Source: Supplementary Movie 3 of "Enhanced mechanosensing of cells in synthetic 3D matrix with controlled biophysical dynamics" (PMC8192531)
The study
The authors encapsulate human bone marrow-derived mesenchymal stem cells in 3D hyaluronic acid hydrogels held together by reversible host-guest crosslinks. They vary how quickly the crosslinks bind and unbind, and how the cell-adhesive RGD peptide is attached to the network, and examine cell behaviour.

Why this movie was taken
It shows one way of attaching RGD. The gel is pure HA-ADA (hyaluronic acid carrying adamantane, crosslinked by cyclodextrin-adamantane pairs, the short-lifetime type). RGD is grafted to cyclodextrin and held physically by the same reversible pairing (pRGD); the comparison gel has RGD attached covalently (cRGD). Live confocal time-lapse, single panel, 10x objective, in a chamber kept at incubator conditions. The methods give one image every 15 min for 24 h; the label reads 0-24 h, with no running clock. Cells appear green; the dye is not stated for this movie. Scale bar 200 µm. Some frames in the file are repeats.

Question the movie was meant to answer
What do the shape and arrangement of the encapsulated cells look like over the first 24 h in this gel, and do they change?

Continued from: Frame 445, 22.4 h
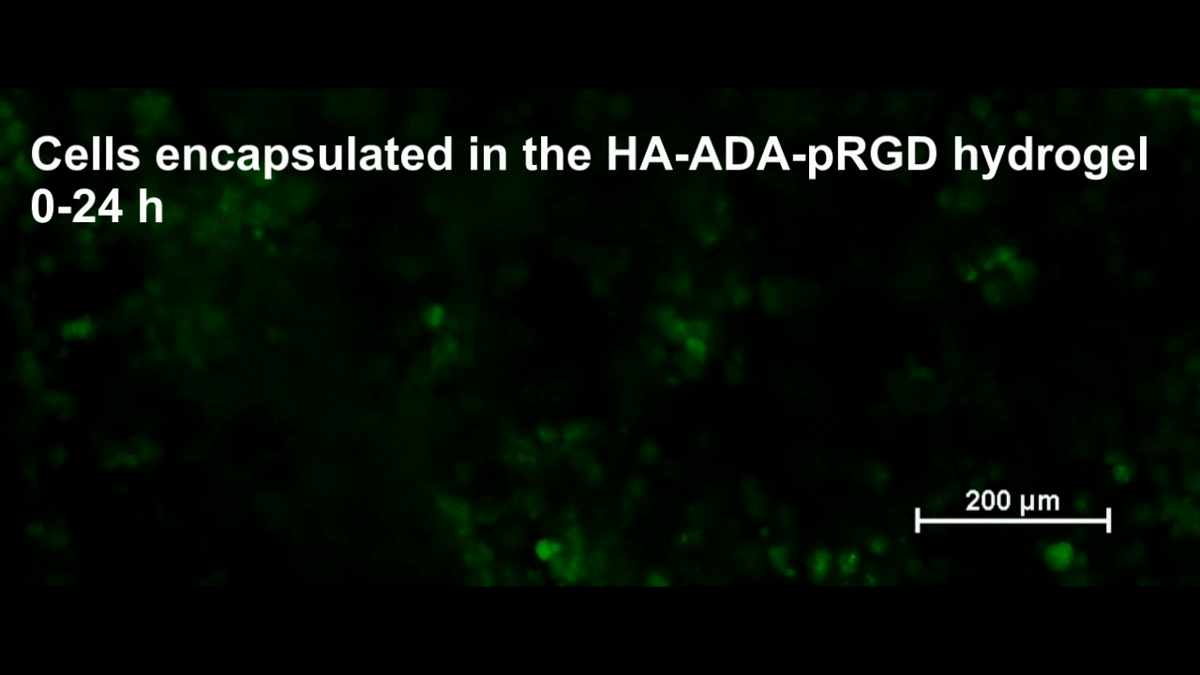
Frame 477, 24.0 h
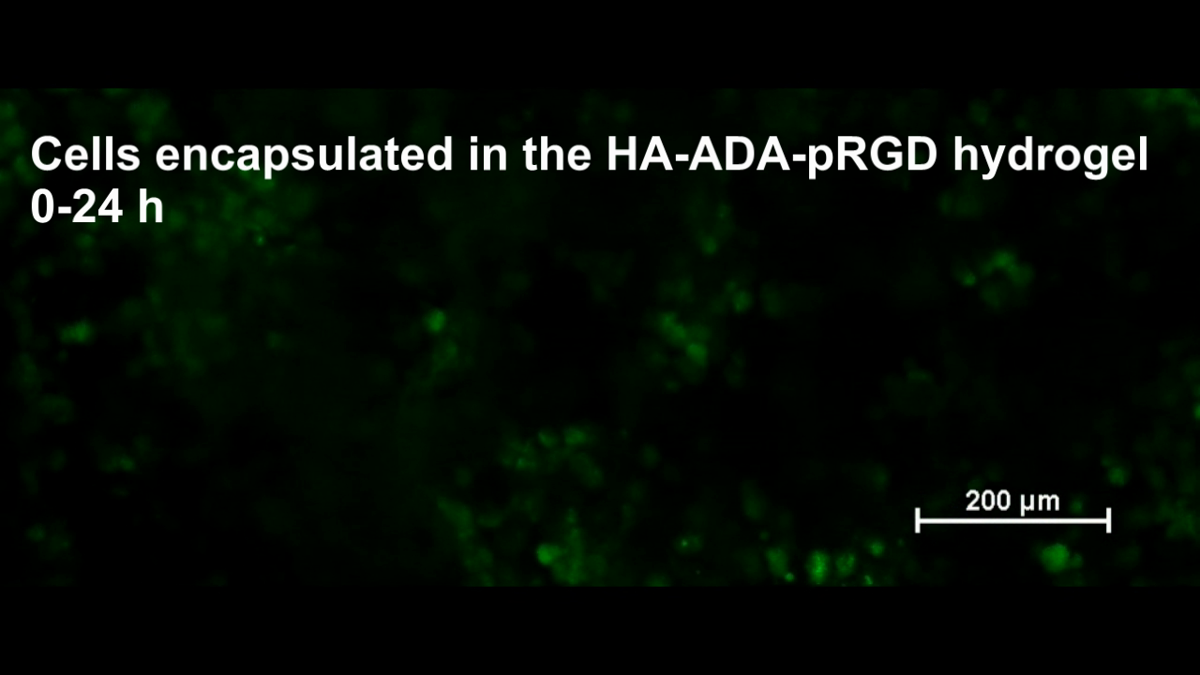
The gel ends the day almost at rest, and most of its mesenchymal stem cells finish rounded and loosely grouped. Cells from the slow side to the far side share a sideways shift of only about 4-6 µm, with more than half of it before about 23.2 h. Because the shift is nearly uniform, it could be residual creep or stage drift, and further shortening along the main axis is too small to measure.

The large round cell below the middle group and the far-side arc dim, while a small cell beside the column, one of the lower touching cells and a granular fragment sharpen. These opposite changes again suggest a slight depth shift rather than death or rearrangement, and the column's lobes do not tighten. The slender curved body beside the lowest cluster brightens and persists but stays about 30 µm long, so it remains a single, uncertain candidate for an elongated cell.

Over 24 h the cells were carried by their matrix, with no clear crawling and no general spreading. Integrins probably gain too little traction on pRGD in this fast-exchanging network, but the cRGD comparison is needed to separate ligand slip from matrix fluidity. Active clustering remains unproven.

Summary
The mesenchymal stem cells sit in a network whose crosslinks and RGD anchors both bind only briefly. To spread, a cell's integrins must hold RGD long enough for actomyosin pulling to mature an adhesion; pRGD probably slips first, although neither adhesions nor ligand are imaged.

The cells start as round, loosely grouped bodies. The gel then carries them along, fastest at 1-2.5 h. By 5.3 h, material passing the slow side has moved about 65-75 µm and that passing the far side about 215-225 µm, shortening the network by roughly 15% along one axis and hardly at all across it. Isolated cells, groups and fragments follow one smooth gradient, so deformation explains the motion better than crawling. Creep continues unevenly, with sideways shear in the first 2 h and again around 6-7, 13 and, in the opposite sense, 17 h. From about 11 to 19 h the gel also shortens by about 5% across the main axis. It almost stops after 20 h, probably as stress dissipates through crosslink exchange.

From 10.6 h, some groups look lobed. The column of touching cells becomes a rough mass by 13-16 h, then resolves into rounded lobes by 19.4 h. No general spreading appears by 24 h.

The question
The movie answers the shape question fairly clearly for the cells in focus: they mostly stay rounded. At most about a tenth of the bodies that can be outlined are strongly elongated at any time, with no sustained rise. The exceptions are few: a far-side cell with small lobes and a 20 µm spur from about 7 h, a ring of oval bodies entering focus from 16-19 h, and a slender curved body near the lowest cluster from 20.4 h. None is seen to lengthen progressively. The 0, 2.3, 5.3 and 10.6 h frames show the rounding best; the 24 h frame is dim and blurred, so thin protrusions could be missed.

It answers the arrangement question only partly. Spacing across the field shrinks and some groups become lobed, but bulk deformation, depth shifts and cells entering and leaving the field prevent a firm claim of active clustering.

The companion movie of the same HA-ADA network with covalent RGD shows what spreading looks like. Its cells also begin round and drifting, grow spindle shapes and thin processes by about 8-12 h, and gather into cords and dense aggregates by 24 h, with strongly elongated bodies rising to about a third. A fast-exchanging network alone therefore does not forbid spreading, as other work with fast-relaxing RGD gels also found (PMC6145256). This favours weak anchorage of pRGD, although one field per gel cannot establish it.

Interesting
First, the gel shortens by about 15% along one axis within 5.3 h, then yields in bursts. I am confident of the deformation but not its cause: settling, water loss or summed cell traction. The cRGD gel also drifts and shortens by several percent while its cells are still mostly round, which makes spread-cell traction an unnecessary cause early on. Beads in cell-free gels, and cell-laden gels treated with blebbistatin, would test this.

Second, groups become lobed or rosette-like between 10.6 and 19.4 h without spreading. Cells with weak matrix anchorage may favour cadherin contacts, but blebbing or focus could look the same; confidence is low. Z-stacks with membrane and nuclear labels, plus N-cadherin blocking, would test this.

Third, the mean signal falls by more than half by 24 h, with fewer smooth, bright cells. Individual cells brightening and dimming fit depth shifts, but the overall loss could also reflect bleaching, dye leakage or death from poor adhesion (anoikis). The cRGD field dims over its first 9 h too, then brightens as cells gather, so some of the loss need not be specific to pRGD. Unilluminated control regions, full z-stacks and a caspase or live/dead assay would distinguish these.

